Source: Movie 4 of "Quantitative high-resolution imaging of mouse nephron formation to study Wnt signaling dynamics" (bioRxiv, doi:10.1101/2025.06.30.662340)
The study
The authors culture dissected mouse embryonic kidneys on fibronectin-coated glass in a low volume of medium and film them live, using two endogenously tagged proteins of the Wnt pathway, to follow Wnt signaling while nephrons form.

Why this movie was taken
To follow a single renal vesicle (RV)/nephron at high resolution, using feedback microscopy that finds the target in a low-resolution scan and then images it at higher zoom. The kidney (E12.5 according to the matching figure) carries Cherry-Lef1 (magenta; Lef1, a transcription factor of the pathway) and Ctnnb1-Venus (green; β-catenin, which acts in Wnt signaling and in cell-cell junctions). Four panels, left to right: Ctnnb1-Venus, Cherry-Lef1, merge, brightfield (BF). Labels in the BF panel mark the RV/nephron and the ureteric bud (UB). Confocal, one image every 10 min; clock in h:min, 00:00 to 14:20. Scale bar 50 µm. Processing described for the movies: smoothing, maximum projection and registration, so shifting black borders are probably from alignment.

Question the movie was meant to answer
Where are the Lef1 and β-catenin signals in the developing nephron, and does their distribution change over time?

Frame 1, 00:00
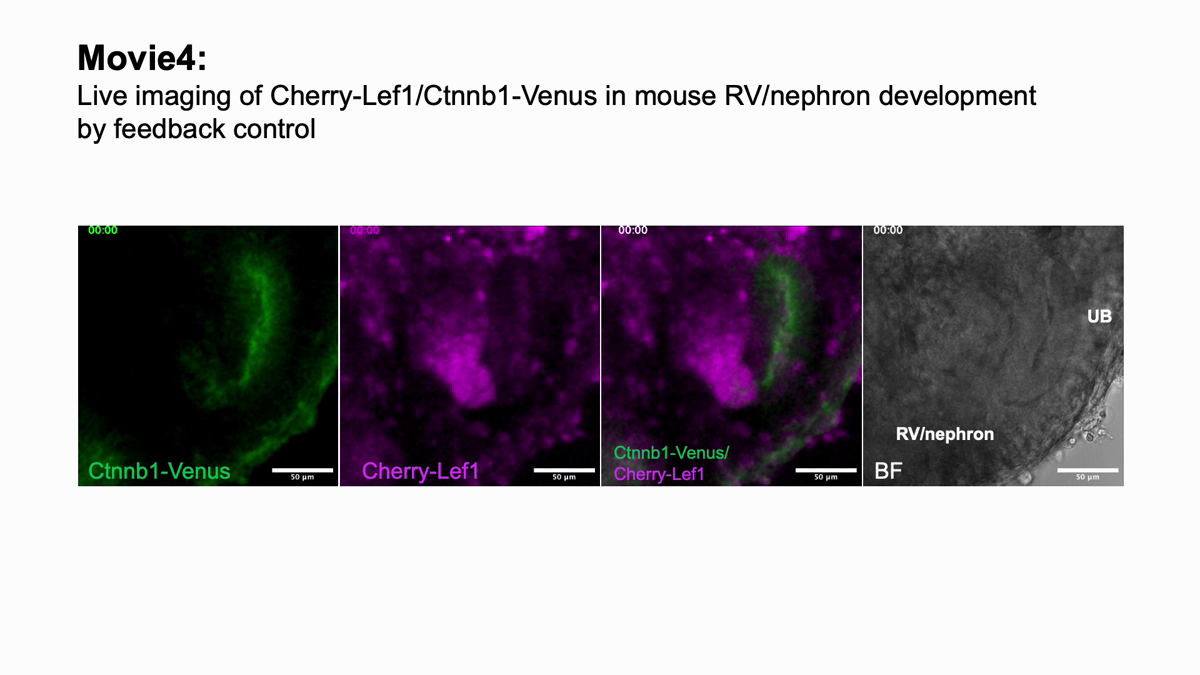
Nephrons form here through dialogue between two tissues. The ureteric bud (UB), the branching epithelium that becomes the collecting ducts, releases Wnt9b. From other work, this induces neighbouring mesenchymal progenitors to express Wnt4 and Lef1 [PMC3928513], aggregate, and become an epithelial renal vesicle (RV), which later elongates, bends and joins the UB. In cells receiving canonical Wnt, stabilised β-catenin partners Lef1 on target genes, while another β-catenin pool links cadherins to actin at junctions. Ctnnb1-Venus reports both pools, so its brightness alone does not measure signaling; Cherry-Lef1 shows where the nuclear partner is abundant. The movie asks how both are arranged as one nephron takes shape.

At the start, the nephron precursor is already a compact Lef1-rich cluster beside the UB, so induction has occurred. It is also slightly waisted: a notch about 10 µm deep on the UB-facing side sets a rounded lobe apart from a broader body. Lef1 fills the lobe, peaks at the waist just behind it and fades to roughly half through the body, consistent with the distal-high pattern known in RVs [PMC4337611]. The UB has little Lef1 but the most β-catenin, concentrated along its midline, probably at apical junctions lining a narrow lumen. Fainter β-catenin curves into the Lef1-rich end, suggesting that epithelial junctions are beginning to assemble there, though nuclear β-catenin cannot be separated in this projection. Cells along the kidney surface also carry β-catenin.

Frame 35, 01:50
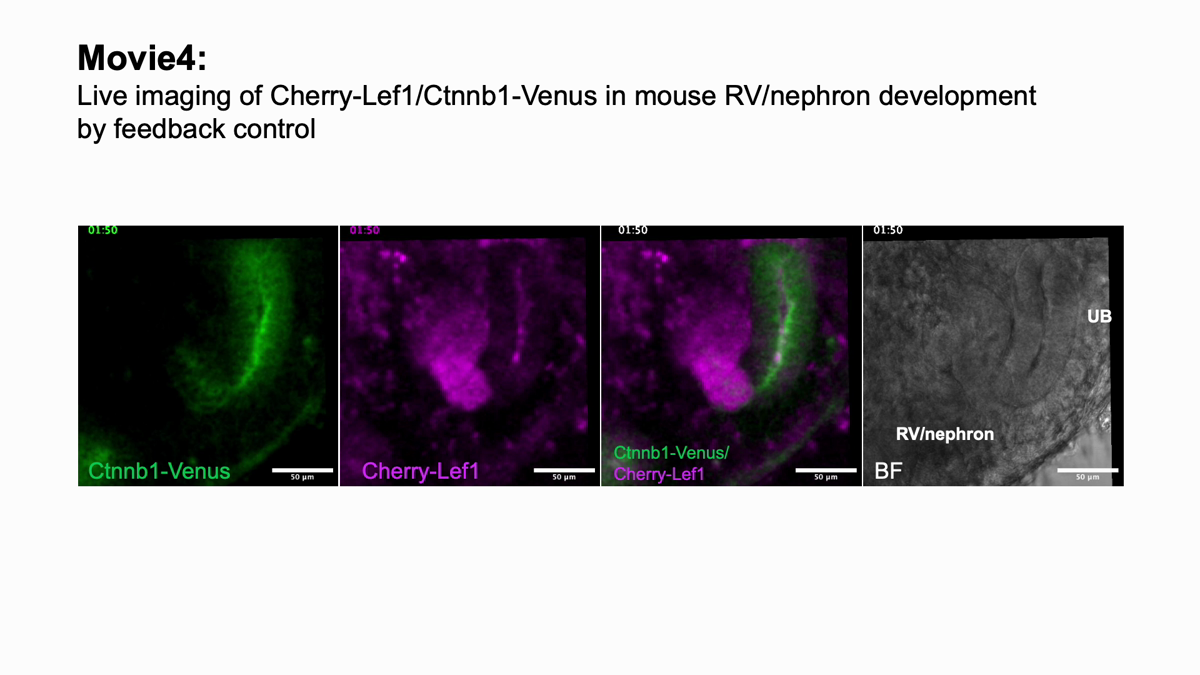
The nephron keeps its polarity through these two hours while the UB epithelium beside it becomes better defined. Lef1 remains highest in the compact end facing the UB and falls off away from it, so this looks like a maintained pattern rather than a brief pulse. β-catenin still curves from the UB tip into that end as fine strands, probably the junctions of epithelialising cells, with no clear sign yet that the two lumens have joined.

In the UB, β-catenin gradually brightens along the midline and across the flanking walls, as expected for tall cells with apical junctions around a narrow lumen. Part of this gain may be optical: the UB outline also sharpens in brightfield while surface β-catenin fades, suggesting that the tissue settled or the focus moved.

A thin Cherry signal also emerges along the UB midline. A nuclear factor should mark scattered nuclei, so this line is more likely luminal material, autofluorescence or bleed-through than Lef1 induction in the UB.

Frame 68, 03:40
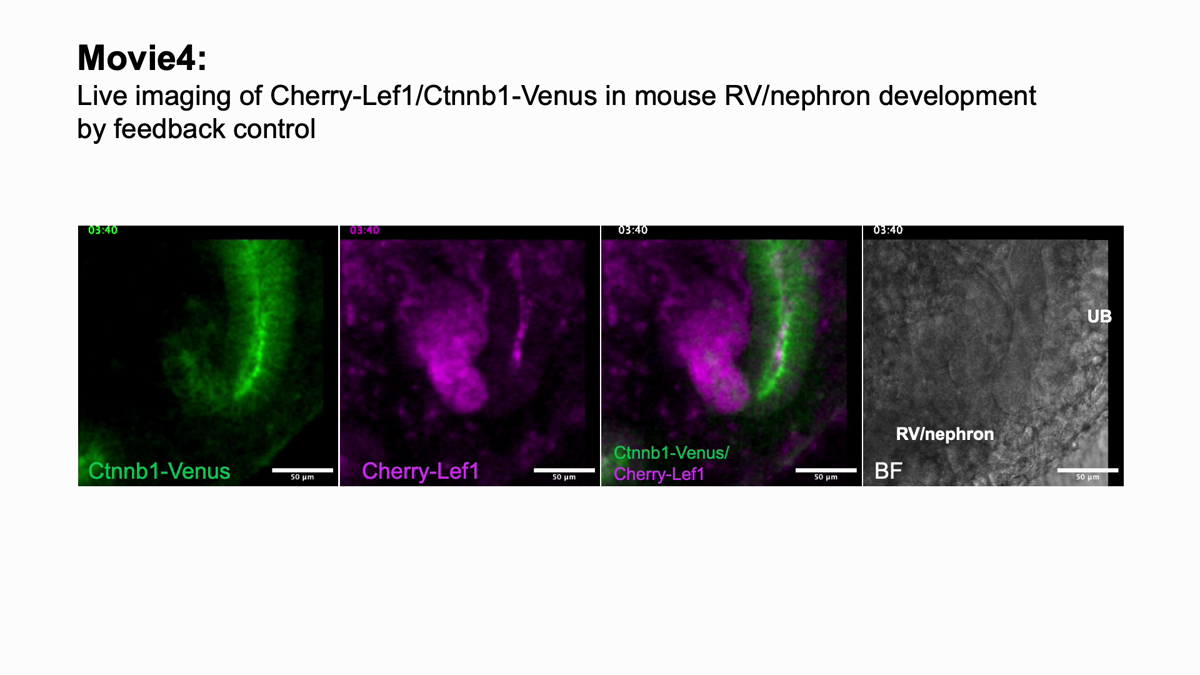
The nephron broadly holds its Lef1 polarity through a second two-hour stretch while its epithelial organisation becomes easier to see. Lef1 stays high in the rounded lobe beside the UB tip and weaker in the broader body behind it, probably sustained by continued Wnt input. Within the Lef1-rich region, however, the waist now outshines the terminal lobe more clearly, with the lobe slipping from nearly nine-tenths to about three-quarters of the waist. The notch between lobe and body on the UB-facing side persists with little change in depth, so folding has not yet clearly advanced. Inside the lobe, β-catenin now forms a clearer curved mesh, consistent with junctions linking cells as they epithelialise; a nuclear contribution remains unresolved. No open connection to the UB is evident.

In the UB, β-catenin now separates into a bright midline and fine cross-striations through both walls, fitting apical junctions and the lateral membranes of tall columnar cells. This clarity increases even as the brightfield outline softens, so the two need not share one focus change, although fading surface β-catenin still points to some shift in depth.

The Cherry line persists along the UB midline without spreading into the walls, further weakening the case for nuclear Lef1 there.

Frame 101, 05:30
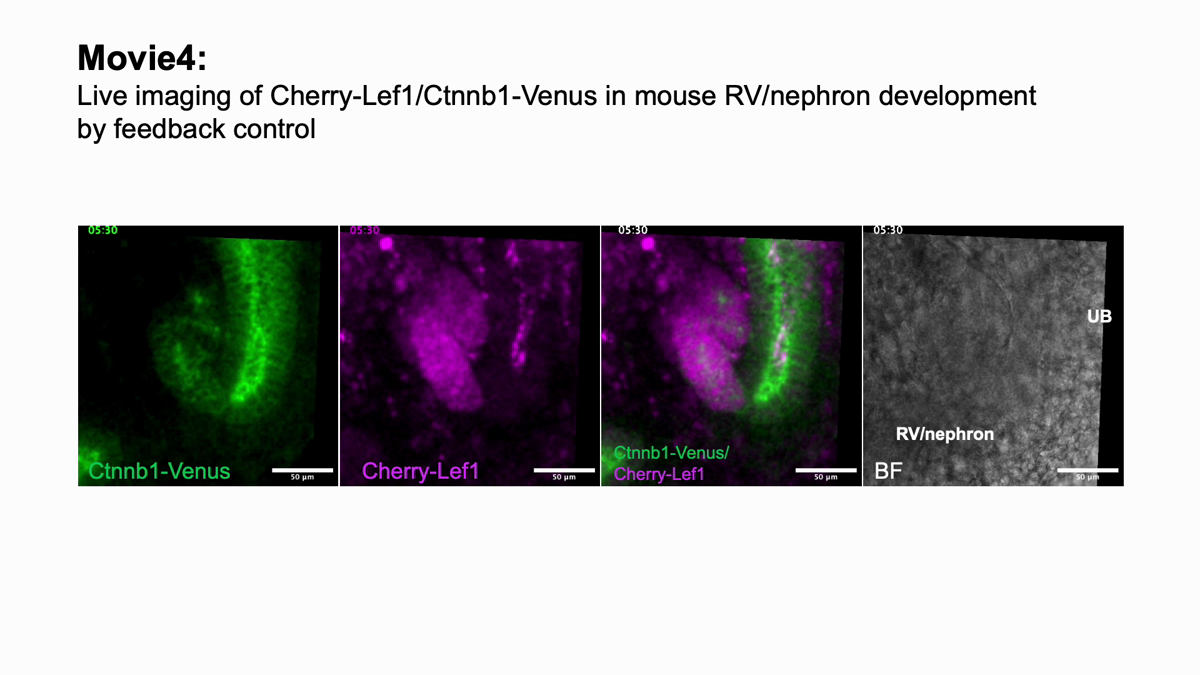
The nephron is now changing shape: over these two hours the rounded Lef1-rich lobe lengthens into an oblique limb running back from the UB tip, the distance from its tip to the Lef1 peak growing from about 40 to 60 µm. The shallow notch already present on the UB-facing side, between this limb and the Lef1-weaker body, persists and becomes the inner angle of a bend. This resembles the start of the bending that turns an RV into a comma-shaped body, although a tilt of the tissue could exaggerate it. Lef1 spans the whole limb but dims at its UB end, so the peak stays back toward the body as the limb extends. The Lef1-rich domain is probably being stretched and remodelled with its cells rather than newly induced.

β-catenin extends farther through the nephron as a curved mesh, with a separate focus in the Lef1-weaker body. Junction assembly probably now spans both regions, and the brighter strands may mark apical surfaces. The mesh ends near the UB tip, but continuity is unproven.

In the UB, the β-catenin midline broadens near the tip around an increasingly beaded Cherry line, which fits material in a slightly widening lumen. Cherry stops short of the tip, where β-catenin is brightest, so bleed-through is now an unlikely source.

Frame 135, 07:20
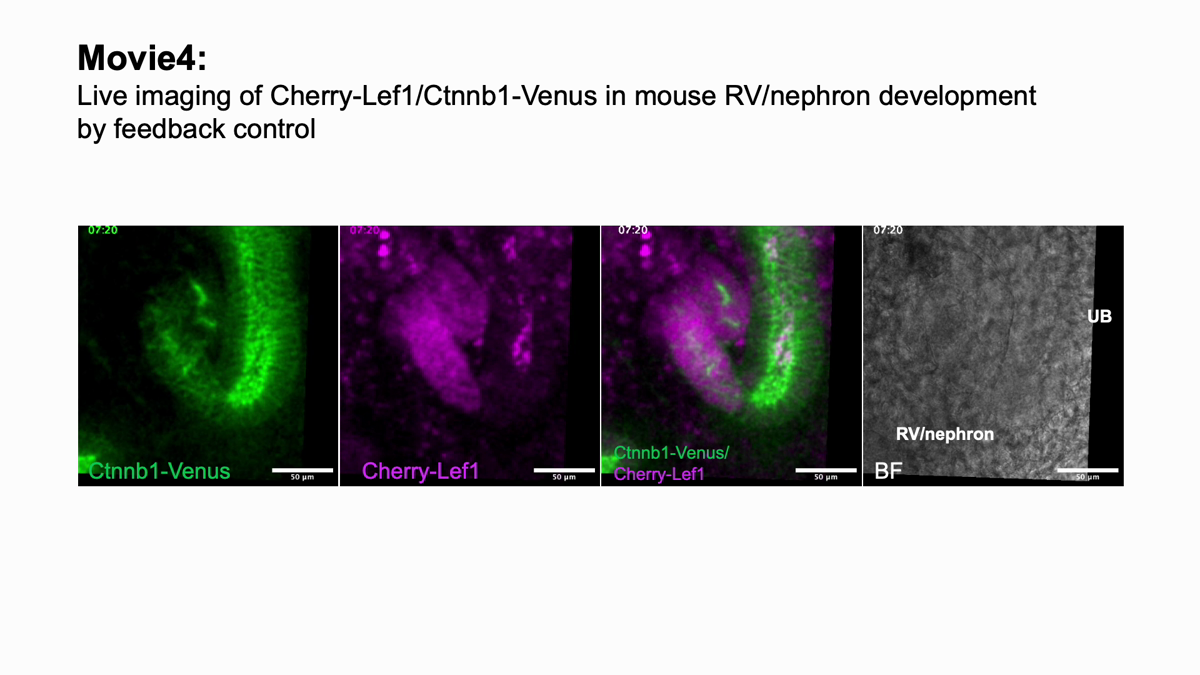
The nephron continues to bend: the shallow notch deepens from about 12 to 20 µm and becomes a cleft between the Lef1-rich limb and the Lef1-weaker body, while the limb tapers down to the UB tip. This strengthens the comma-shaped-body reading, because the cleft deepens progressively while the neighbouring UB keeps its overall form, making tissue tilt alone less likely. Lef1 still marks the limb more strongly than the body in its upper part, but it grades along the limb: highest where the limb meets the body and down to about 60% of that near the UB. Bending and lengthening therefore stretch the pattern rather than simply carry it along.

In the body, the β-catenin focus resolves into short, bright strands beside the cleft, separate from the limb's curved mesh. Such narrow lines probably mark apical junctions gathering around a forming lumen, which apical constriction could help fold, though neither is shown directly. The limb now abuts the UB tip, but a shared lumen is not evident.

At the UB tip, the β-catenin midline broadens into a fine mesh resembling apical cell outlines seen face-on. Either a widening lumen or a changed viewing depth could expose them.

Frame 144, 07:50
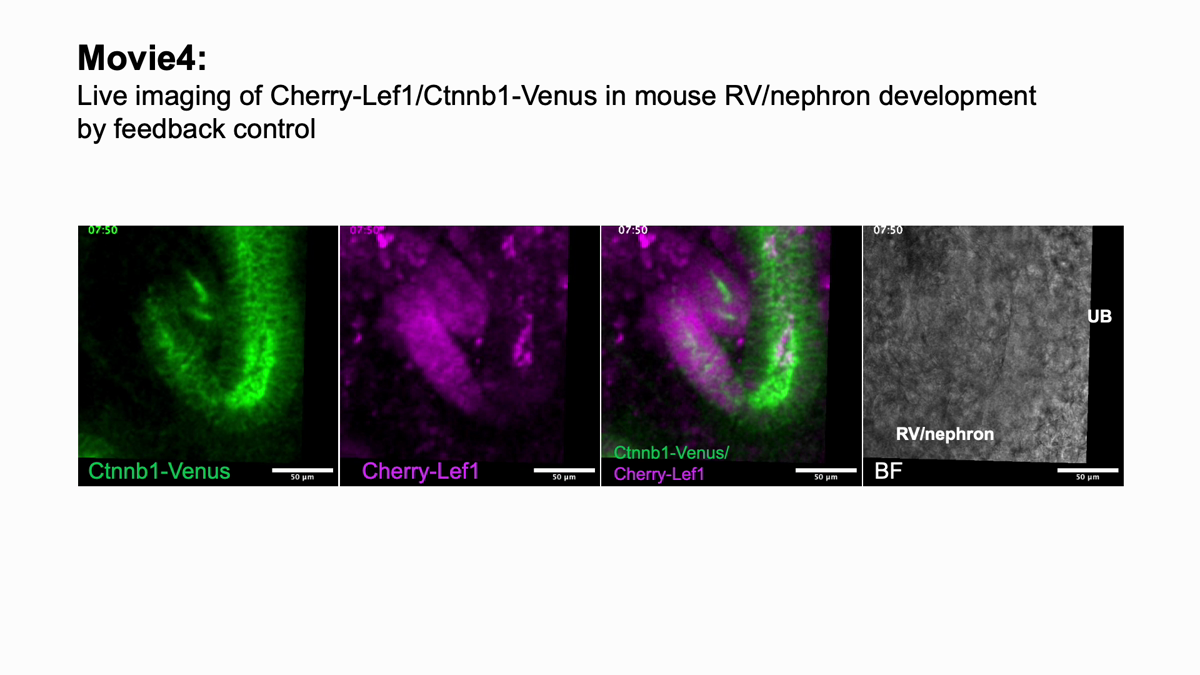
Over this half hour the nephron refines its epithelium more than its shape: the cleft and bent outline persist, as expected if folding takes hours. In the Lef1-weaker body, two β-catenin strands remain distinct beside the cleft, an oblique upper one and a shorter lower one, with a dark gap between them. The lower strand lengthens slightly. Both still fit apical junctions gathering at separate sites.

In the limb, β-catenin fills in more evenly down to the UB tip, consistent with continued junction assembly. Lef1 still spans the limb but is only about half as bright at the end touching the UB as where limb meets body. This continues the slow decline of the preceding hours, and β-catenin brightens in the same stretch, so loss of light from depth alone is an unlikely explanation. Whether Wnt response falls with Lef1 is not measured. The two epithelia meet closely, but no shared lumen is resolved.

Near the UB tip, β-catenin now borders the Cherry line more clearly on both sides, supporting luminal material enclosed by apical junctions.

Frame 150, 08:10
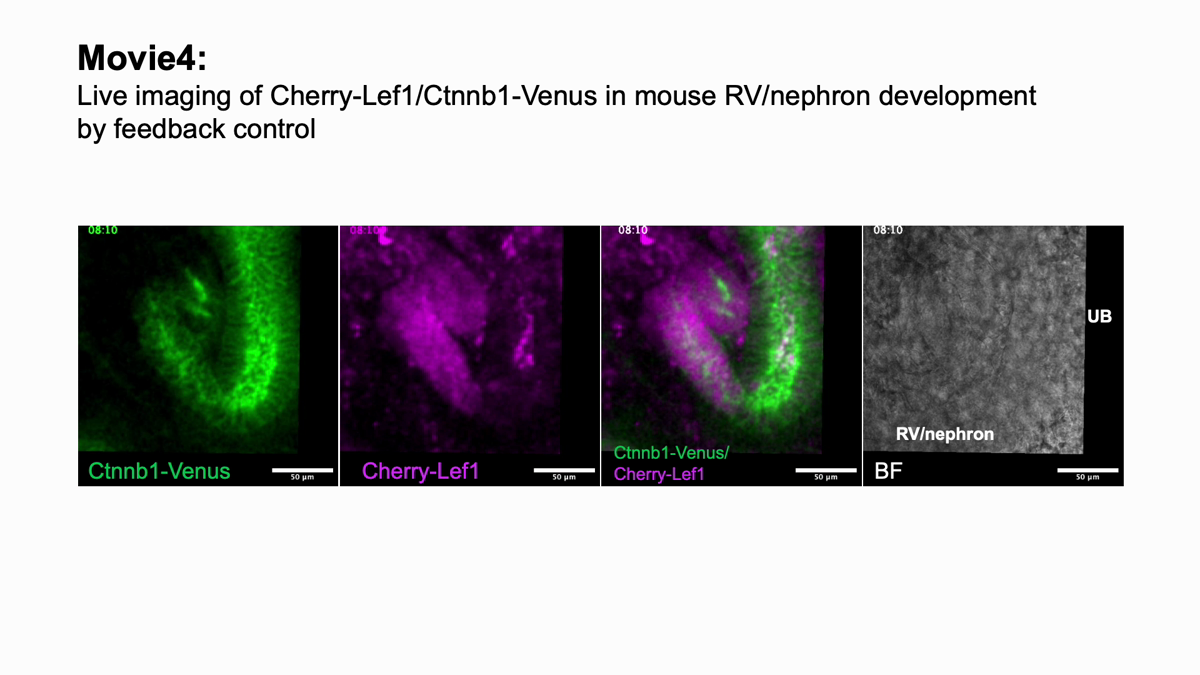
The nephron keeps its bent form and Lef1 pattern over these 20 minutes, which is expected if folding and changes in cell identity take hours. Lef1 still fills the limb, is brightest where limb meets body, and remains visible at roughly half that level near the UB tip, so its decline there is not progressing to sudden loss.

In the body, the two short β-catenin strands are still distinguishable, but the lower one now lies almost against the end of the upper one. The junctions they mark may be drawing together, although so small a change could also come from viewing depth.

At the UB tip, the bright β-catenin borders give way to a broader, cell-sized mesh that curves toward the limb's own mesh. A sampling depth that exposes more apical outlines explains this better than rapid junction remodelling, because both markers dim at 08:00 for a single time point, in UB and nephron alike, then recover. The epithelia meet closely, but a shared lumen remains unproven.

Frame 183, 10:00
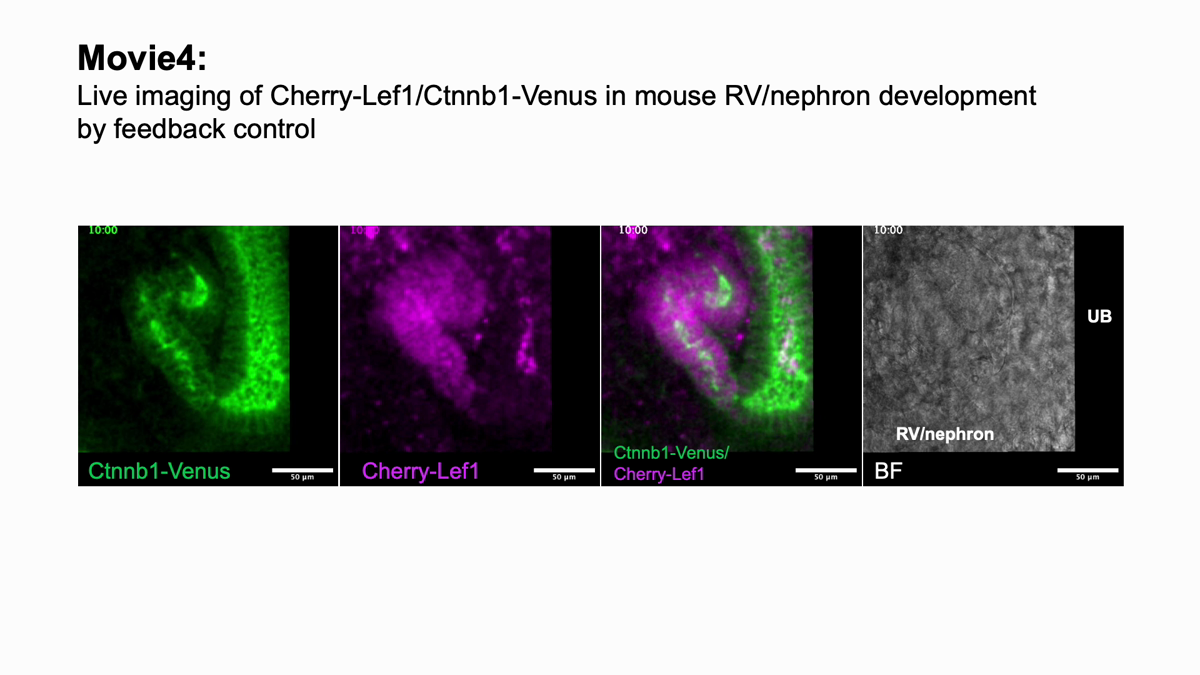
The nephron's limb is consolidating into a polarised tubule. Its diffuse β-catenin mesh gradually condenses into a narrow, beaded line along the limb's core, flanked by Lef1-positive cells, by 10:00. Because this builds over more than an hour, junctions probably are gathering at apical surfaces around a slit-like lumen, although the lumen itself is not visible. In the body, the two β-catenin strands meet end to end between about 08:20 and 08:40 and stay joined, then curl into a compact hook, perhaps as two apical sites merge around one small lumen. The cleft meanwhile deepens from about 25 to above 30 µm, so bending continues.

Lef1 is strongest where the limb meets the body, and this bend brightens modestly while the stretch near the UB tip stays at about half its level. The contrast therefore now grows by a gain at the bend rather than a further loss beside the UB. That could reflect more Lef1 per cell or cells packing into the bend.

The UB tip's β-catenin mesh now points into the limb, almost meeting its beaded line. This fits two epithelia aligning to join, but a continuous lumen remains unproven.

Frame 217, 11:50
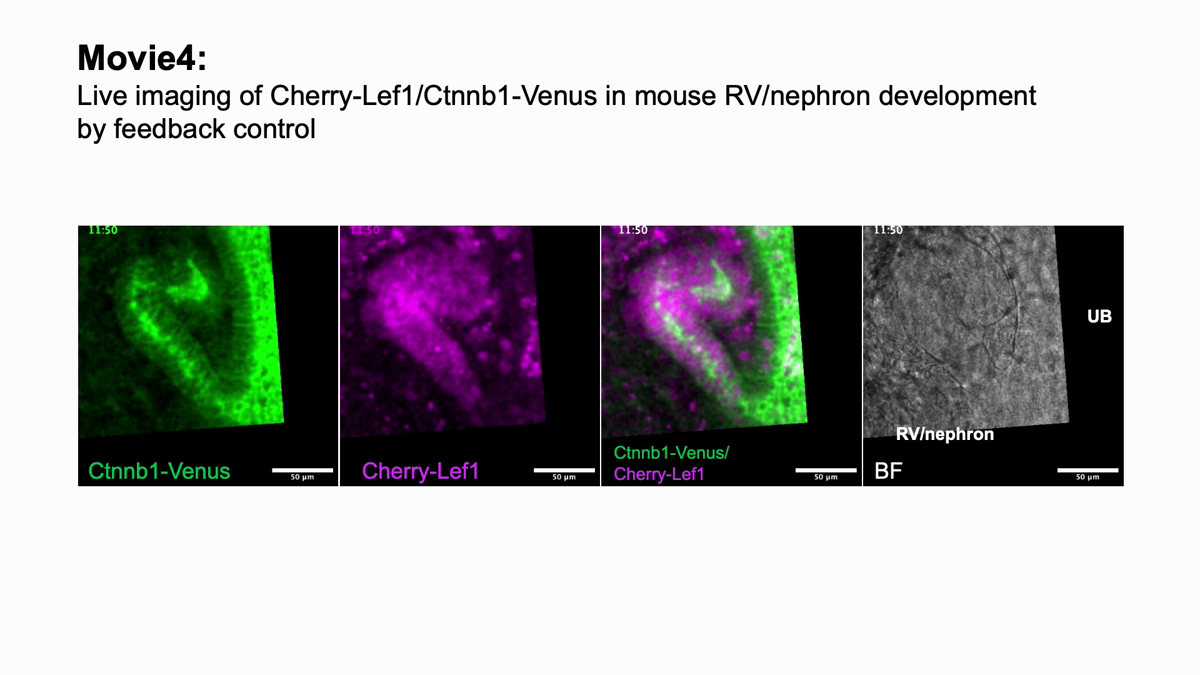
The nephron's limb continues to organise into a tubule. Its beaded β-catenin core becomes a longer, nearly continuous line, and by 11:50 fine striations extend from it into the Lef1-positive walls. This is the pattern the UB showed earlier, so the limb cells are probably becoming columnar, with apical junctions around a slit-like lumen and lateral membranes between neighbours. In the body, the hook gains an arm toward the upper limb, giving a V, perhaps as their lumens align, although the two signals remain distinct.

Lef1 continues to build up at the rounded bend between limb and body, while the stretch beside the UB stays nearly constant at somewhat under half that level. β-catenin in that same stretch is brighter than before, so the low Lef1 there is probably not just signal lost with depth.

UB β-catenin jumps by about a third at 10:10, drops back for one time point at 11:00 and returns, together with the background, so this step reflects imaging rather than new protein. Near the UB the limb's bright core gives way to a finer, dimmer mesh that reaches the UB tip's β-catenin. The epithelia are aligned, but image rotation crops part of the UB and fusion remains unproven.

